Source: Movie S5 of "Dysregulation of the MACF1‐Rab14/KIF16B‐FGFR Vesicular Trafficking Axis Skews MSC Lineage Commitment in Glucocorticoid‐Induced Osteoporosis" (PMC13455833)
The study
The authors ask how long-term glucocorticoid exposure affects whether mesenchymal stem cells become bone or fat cells. They examine the cytoskeletal linker MACF1, the small GTPase Rab14, the motor protein KIF16B and the transport of FGF receptors in cells given the glucocorticoid dexamethasone (Dex).

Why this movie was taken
It is the untreated control (printed label "Con"), to be compared with a Dex-treated cell in a separate movie. It shows a live mouse C3H10T1/2 cell co-transfected with mCherry-Rab14 (red) and EGFP-KIF16B (green); yellow is where the two overlap. Single panel. The matching figure legend gives confocal imaging at 1 frame per 10 s after 20 ng/mL FGF2; no clock is printed, and the file contains repeated frames. The printed scale bar reads 25 µm in the first frame and 50 µm in the last, at about the same drawn length, so the scale is uncertain. Yellow and white arrows are drawn on the frames; their meaning in this movie is not stated.

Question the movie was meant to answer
Where are Rab14- and KIF16B-labelled vesicles in an untreated cell, and how, if at all, do they move over time?

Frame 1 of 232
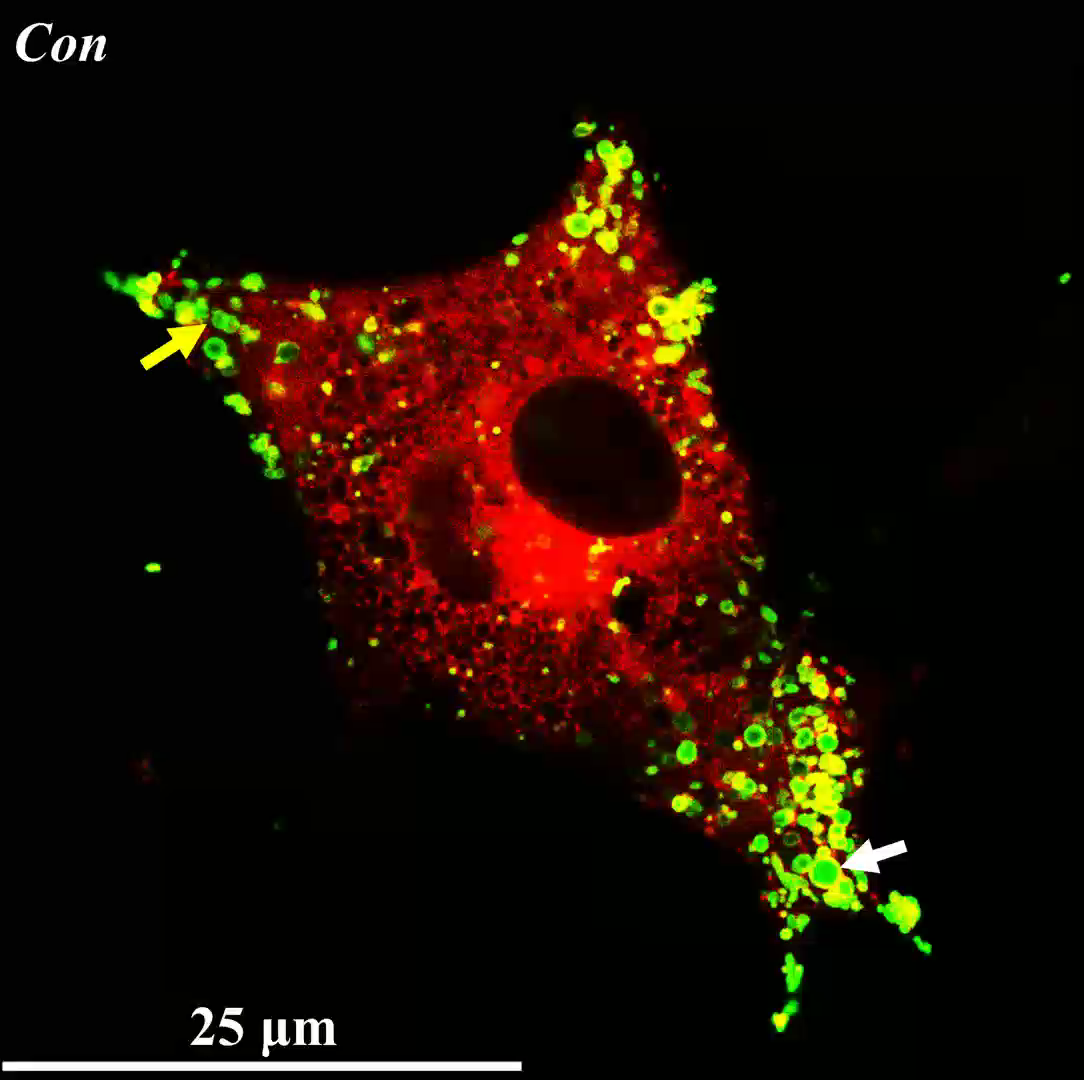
This mesenchymal stem cell sorts membrane cargo between a central hub and its edges. Rab14, a small GTPase of Golgi and endosomal membranes, in its GTP-bound form can bind KIF16B, a kinesin-3 that also binds the endosomal lipid PI3P through its PX domain (PMC10494930). KIF16B walks toward microtubule plus ends, which mostly point outward, and in other work the pair carries FGF-receptor vesicles. By the legend the cell has had FGF2, so "untreated" here means without dexamethasone: it provides the baseline for asking whether the glucocorticoid disturbs that traffic.

The cell is already strongly polarised. Rab14 is densest beside the nucleus, probably in the Golgi and recycling compartment, and spreads through the cytoplasm as a diffuse or membrane-bound pool around unlabelled organelles; the nucleus largely excludes it. KIF16B instead sits on vesicles crowded into the cell's corners and protrusions, with few near the centre, as expected if outward transport has been running. Many of these vesicles also carry Rab14, while others are mainly KIF16B. Several appear as rings, so the label marks the limiting membrane of swollen, probably endosomal, compartments; in macrophages, overexpressed KIF16B can itself produce giant endosomes and peripheral crowding (PMC10494930), so both may be exaggerated here. FGF receptor is not labelled, and one frame cannot show whether the vesicles are moving or parked.

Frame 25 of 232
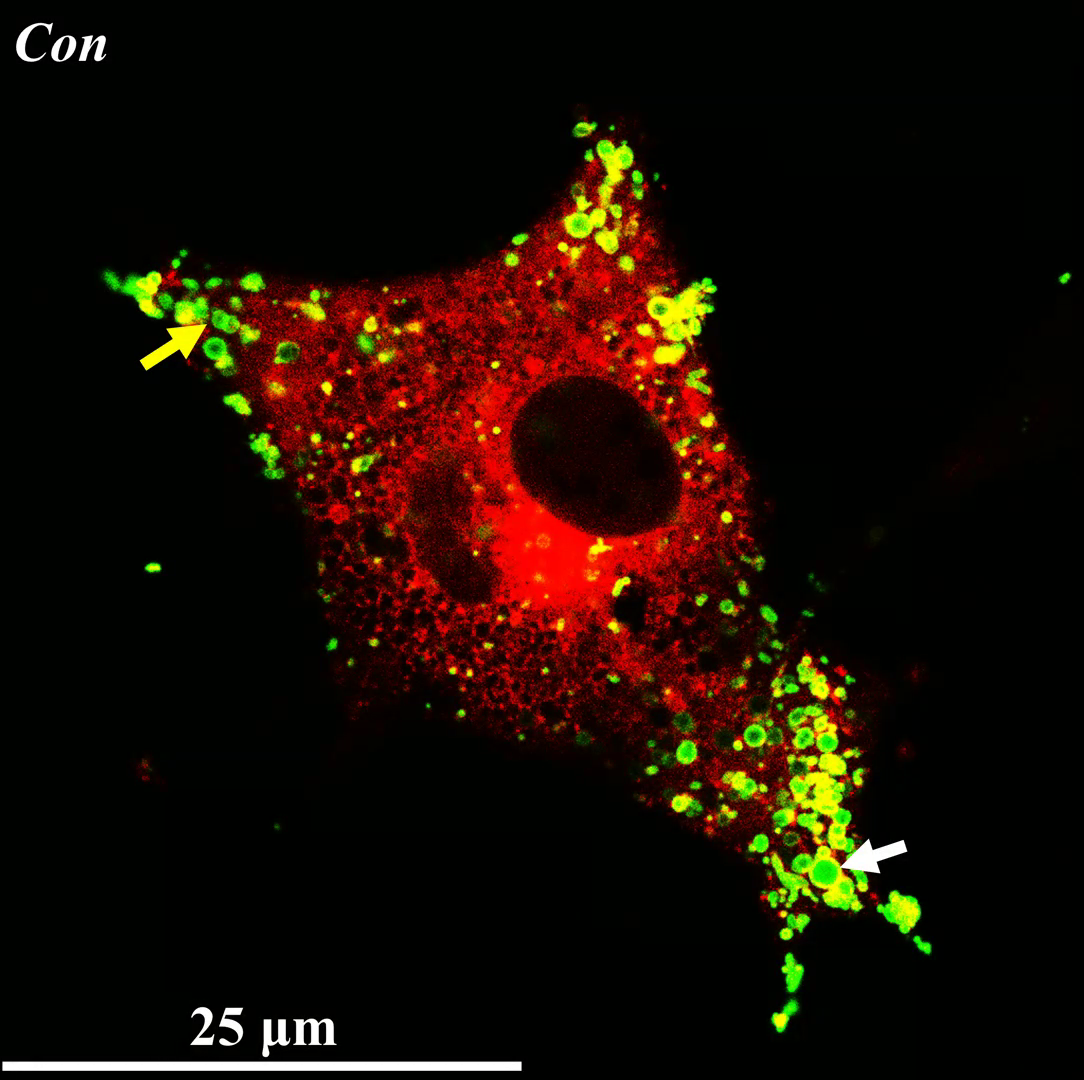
The cell shows no vesicle transport over this interval. The large KIF16B rings in the protrusions, the clusters along the edge and even the smallest puncta near the nucleus all keep their places. Free or motor-bound endosomes in living cytoplasm normally jitter or step within seconds, so such complete stillness, in a file known to repeat frames, probably means one time point is being held. It is therefore not evidence that the vesicles are tethered or that KIF16B is inactive.

Detail sharpens only because the video compression settles, but this makes small rings and puncta easier to see within the dense perinuclear Rab14 pool. Some carry KIF16B as well, so the two proteins already share some membranes near the hub, not only in the protrusions. That would fit the motor being recruited before outward transport, although these could equally be vesicles that have returned or have never left.

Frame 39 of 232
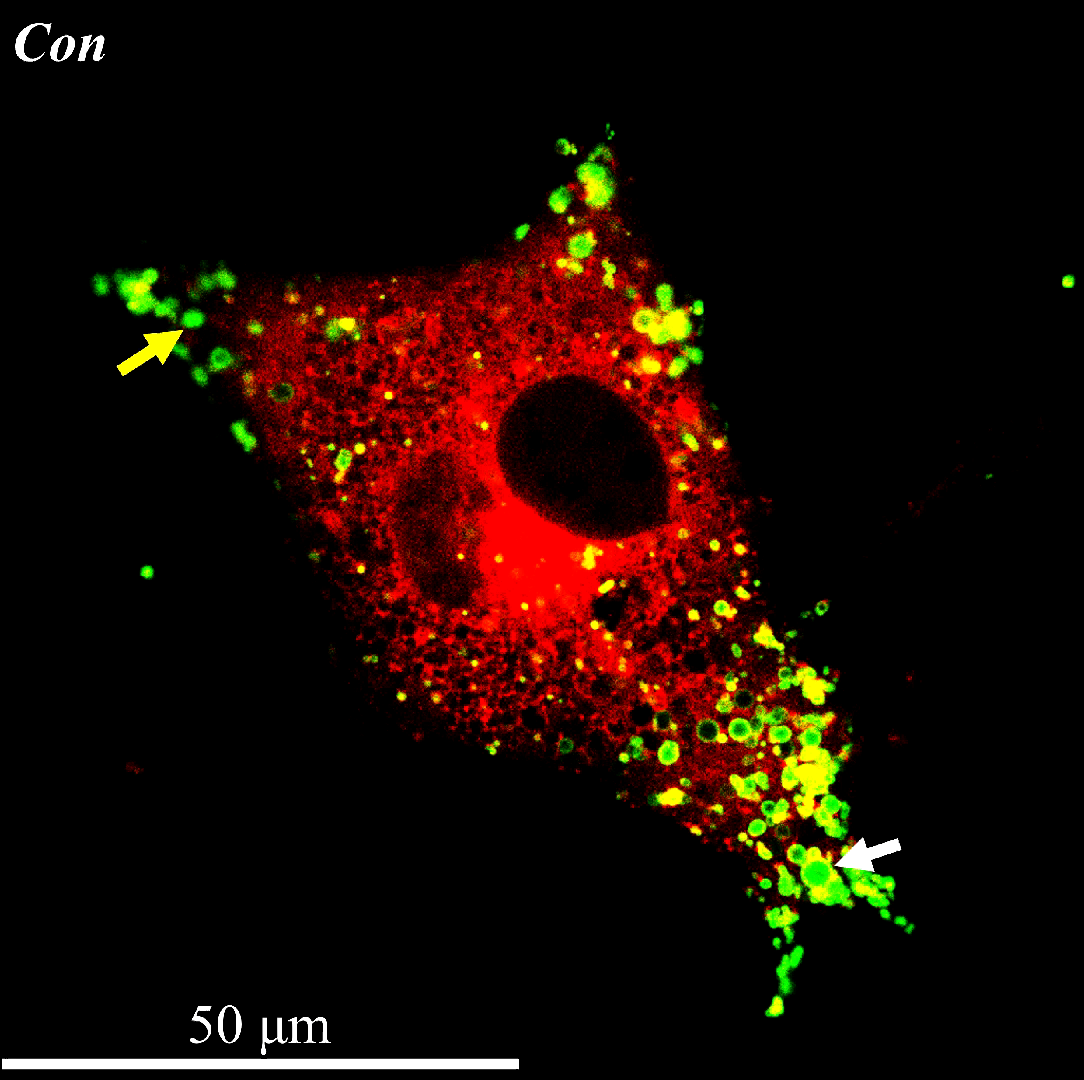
The control cell is now visibly moving its endosomes, which supports the earlier stillness being a held image rather than paralysed traffic. At the corners and along the edge beside the nucleus, small KIF16B vesicles have changed places and regrouped, while large rings in the lower pole keep nearly the same arrangement. The arrowed vesicle in the left corner appears to lie nearer the tip, compatible with plus-end transport, whereas the big arrowed ring has barely moved, probably because it is crowded in or anchored. No vesicle can be traced from hub to edge.

The cell is also changing shape: its nucleus and body have shifted slightly leftward relative to some outlying fragments, the upper protrusion is shorter, and a vesicle-filled spur at the lower pole lies closer in. Cortical remodelling could therefore carry vesicles without KIF16B stepping. The Rab14 hub and central cytoplasm look brighter in this more saturated image, yet fewer KIF16B vesicles show Rab14, most clearly in the left corner, where rings also blur into discs. A shifted focal plane explains that more simply than Rab14 leaving the membranes. The changed scale label, over a bar of the same length and a nucleus of the same size, and the unknown time gap rule out speeds.

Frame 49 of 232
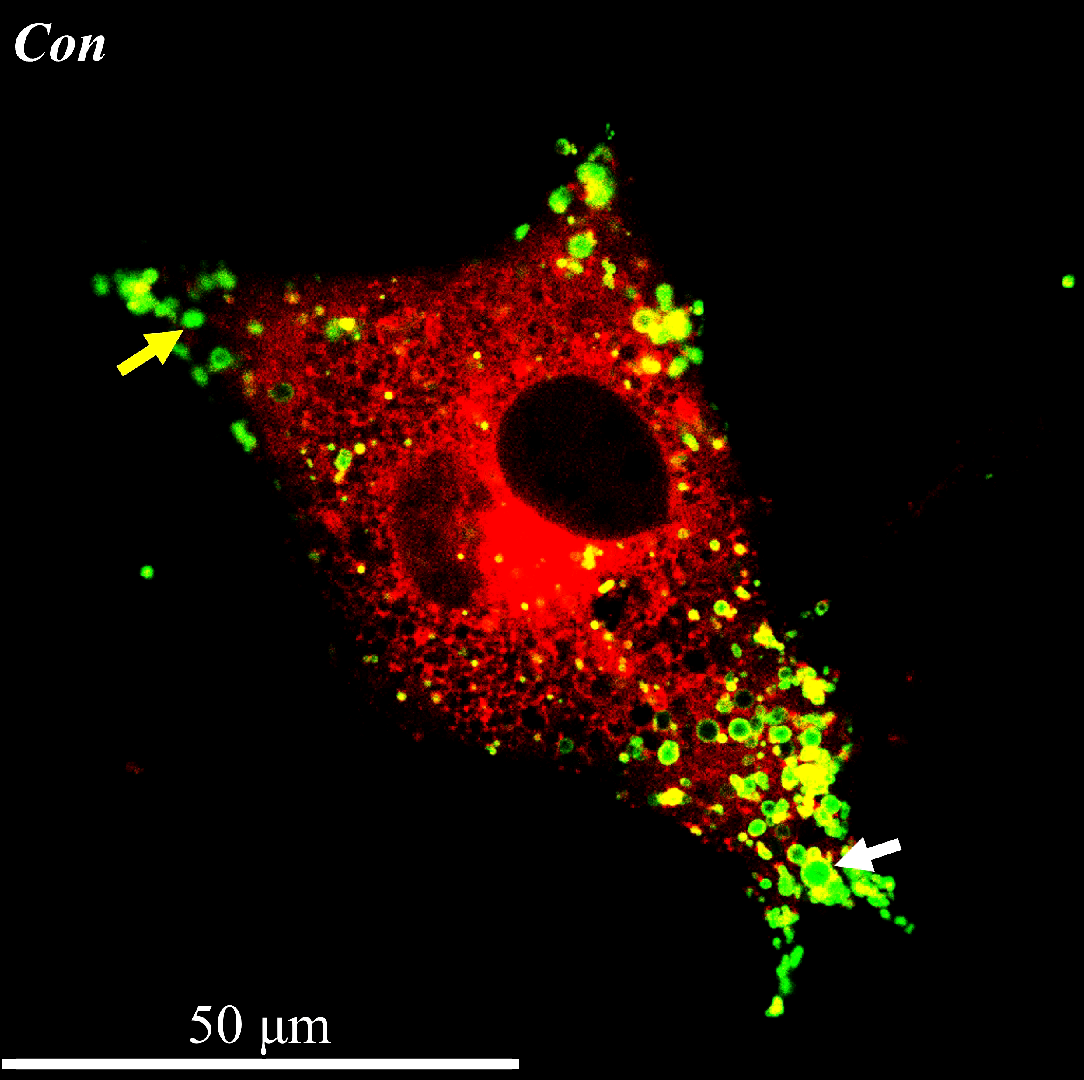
The cell shows no new transport over this interval. Every Rab14/KIF16B punctum around the hub, the vesicle cluster on the edge beside the nucleus and both arrowed endosomes keep their positions, and even the fine texture of the Rab14 pool is unchanged. As in the earlier hold, stillness that extends to the smallest puncta probably means one time point is being repeated, so it says nothing about whether KIF16B has paused or its cargo is anchored. The vesicle rearrangement seen earlier therefore remains the only evidence of movement so far.

The held view does show that the Rab14 hub lies between the sharply dark nucleus and a second, dimmer oval that largely lacks Rab14. This oval could be a second nucleus or a nuclear lobe partly outside the focal plane, which would place the hub, probably Golgi and recycling membranes, between two nuclear profiles. Without a DNA or Golgi marker, this stays a guess.

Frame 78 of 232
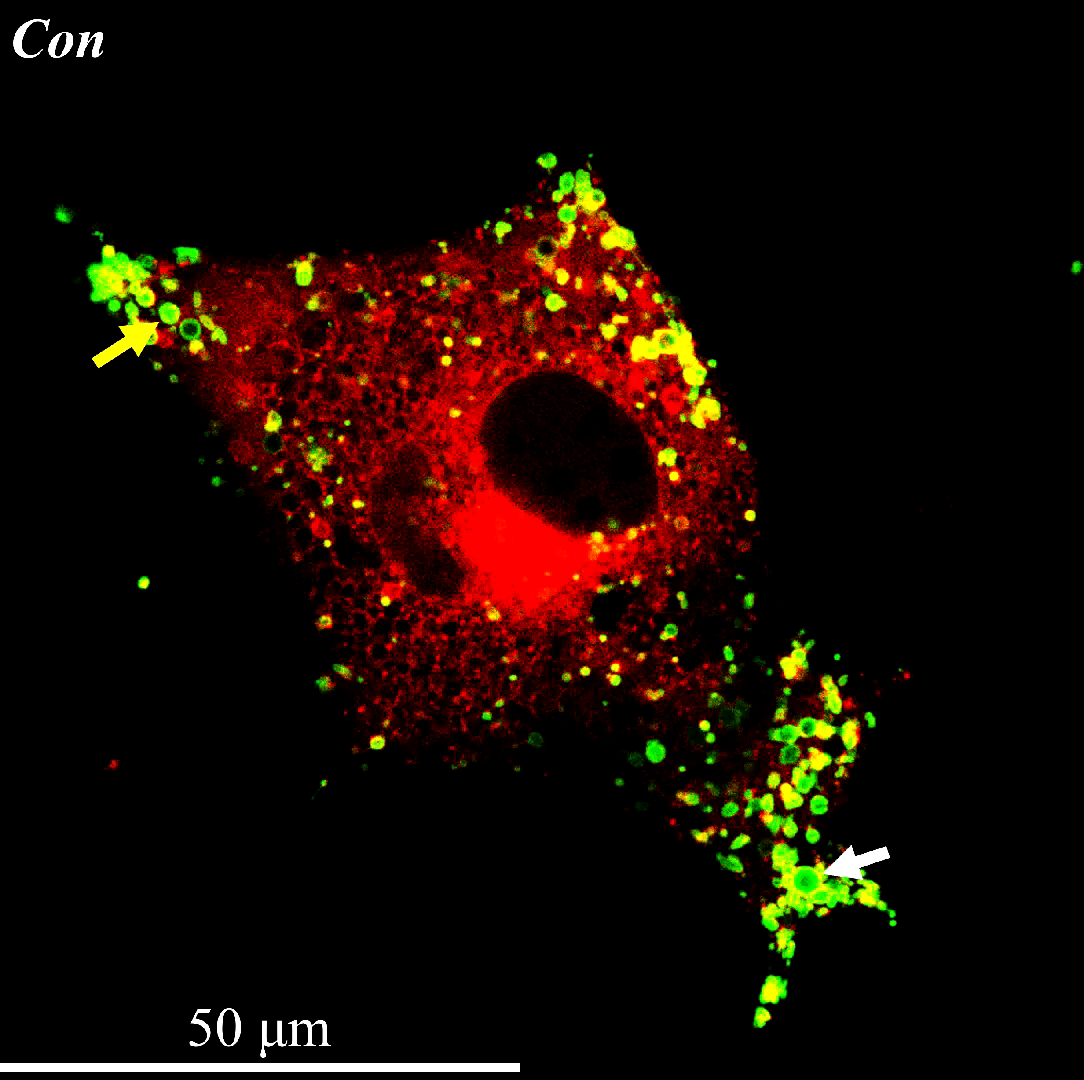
The cell's endosome traffic is running again, and the vesicles are mostly redistributing near the periphery. In the left corner, a KIF16B ring draws close to the arrowed vesicle, and both end nearer the compact cluster at the tip. That fits plus-end stepping, although the nucleus and background spots also shift, so the arrowed vesicle's own net advance is small. Beside the nucleus, vesicles carrying both proteins now form a chain along the edge, while crowded vesicles in the lower pole separate around a nearly stationary arrowed ring, probably still anchored or hemmed in.

Early in the interval, most left-corner vesicles sharpen into rings that carry Rab14 again, in a single step, so its earlier absence from them was probably focal. In the same step the neck above the lower pole loses much of its Rab14 signal and stays dim. The cytoplasm there may be thinning into a tail, or leaving the focal plane. The Rab14 hub and dimmer oval persist while nearby puncta change, so the hub is stable as small carriers come and go. No carrier can be followed from hub to edge.

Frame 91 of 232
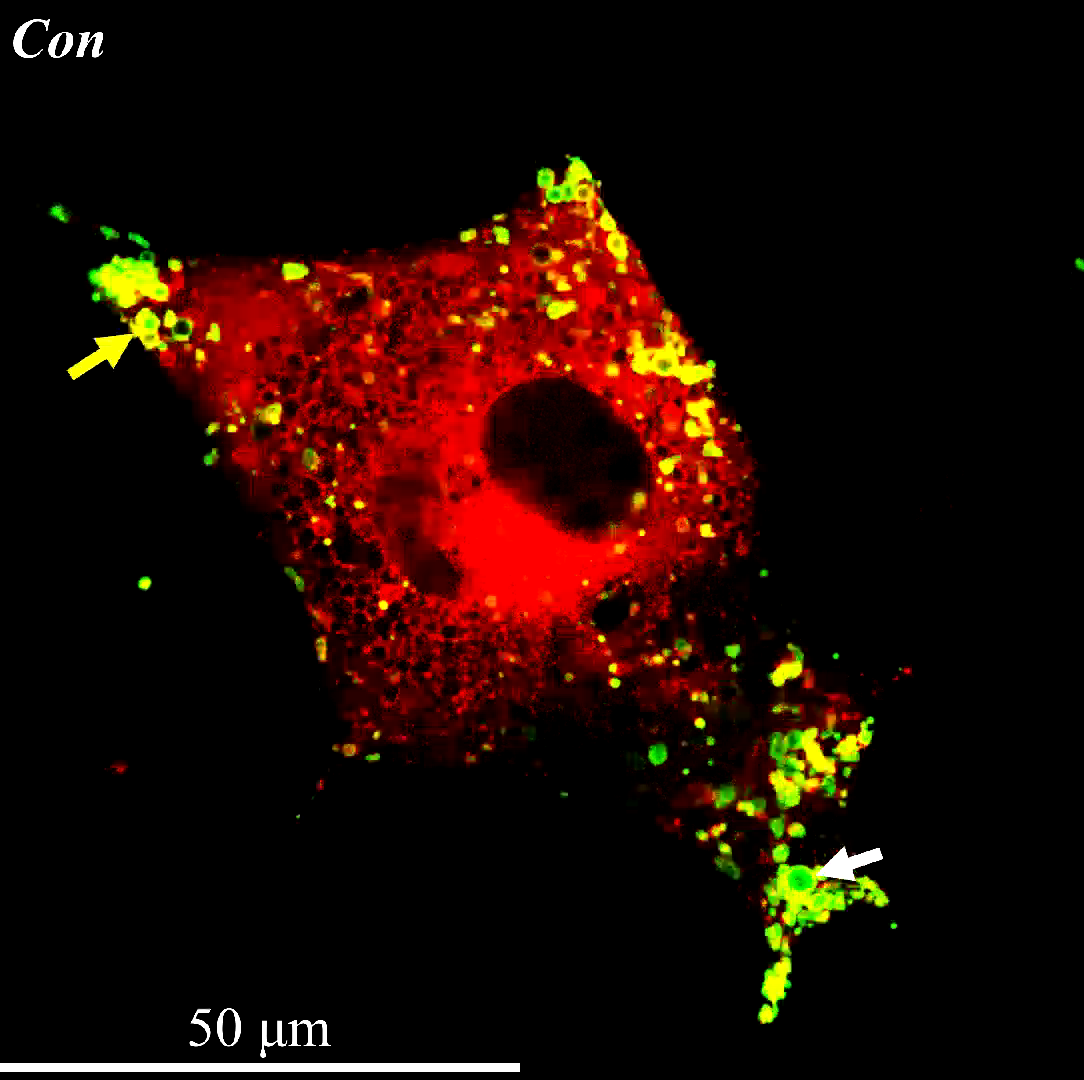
The cell's left corner now gives the clearest sign so far of an endosome moving outward. The arrowed ring has shifted toward the corner's outer margin and the neighbouring dark-centred ring has followed less far, while the nucleus and the detached fragment beside the cell barely moved, so whole-cell drift does not explain it. KIF16B stepping toward microtubule plus ends would fit, but the tip cluster has drawn slightly inward, so local contraction may also be narrowing the gap. KIF16B-bearing vesicles also line up beyond this cluster, probably along a thin process or retraction fibre.

Elsewhere vesicles regroup rather than stream outward. The chain beside the nucleus gathers into clumps, and the upper lower-pole vesicles pack together, while the large arrowed ring there hardly moves, again suggesting anchoring or crowding. The Rab14 hub persists. Brighter Rab14 and broader overlap accompany coarser compression, so they do not establish new recruitment or vesicle fusion.

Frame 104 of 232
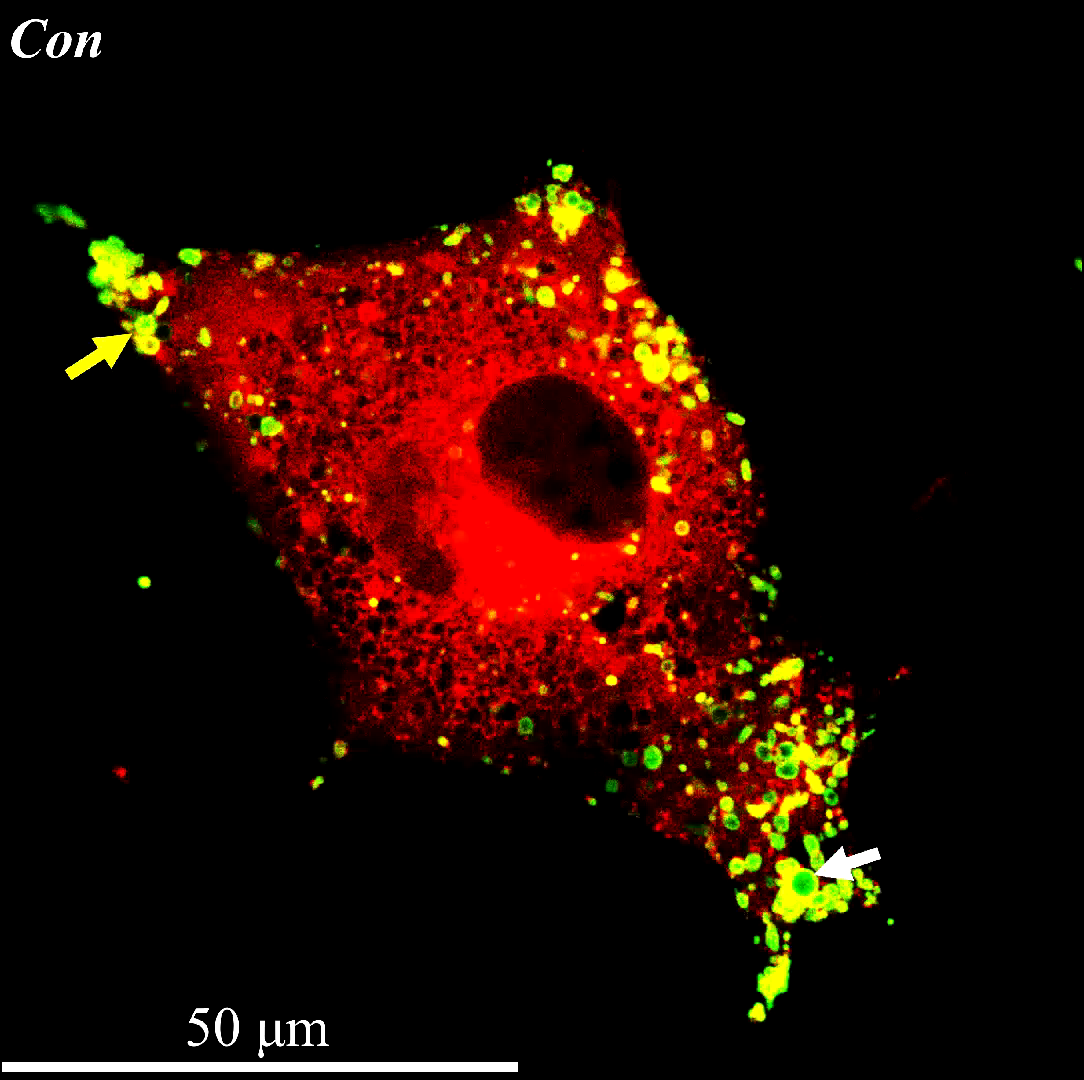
The lower neck of the cell is still filled with cytoplasm: Rab14 signal again runs continuously from the hub into the lower pole, around many unlabelled, organelle-sized gaps. This corrects my earlier suggestion of a thinning tail; the dimming was probably a focal or compression effect, since the signal returns in one step with a sharper image after a held view.

In that same step, endosomes have rearranged in different directions. Elongated vesicles carrying mainly KIF16B now lie along the margin beside and below the nucleus, where few were visible before, probably delivered there or brought into focus. In the left corner the dark-centred ring has caught up with the nearly stationary arrowed one, and the tip cluster sits farther out, fitting outward movement. The upper-corner vesicles instead lie farther in, so retraction or return traffic also operates. The large arrowed lower-pole ring again holds its place while its neighbours spread out. Separate rings within former clumps argue against wholesale fusion.

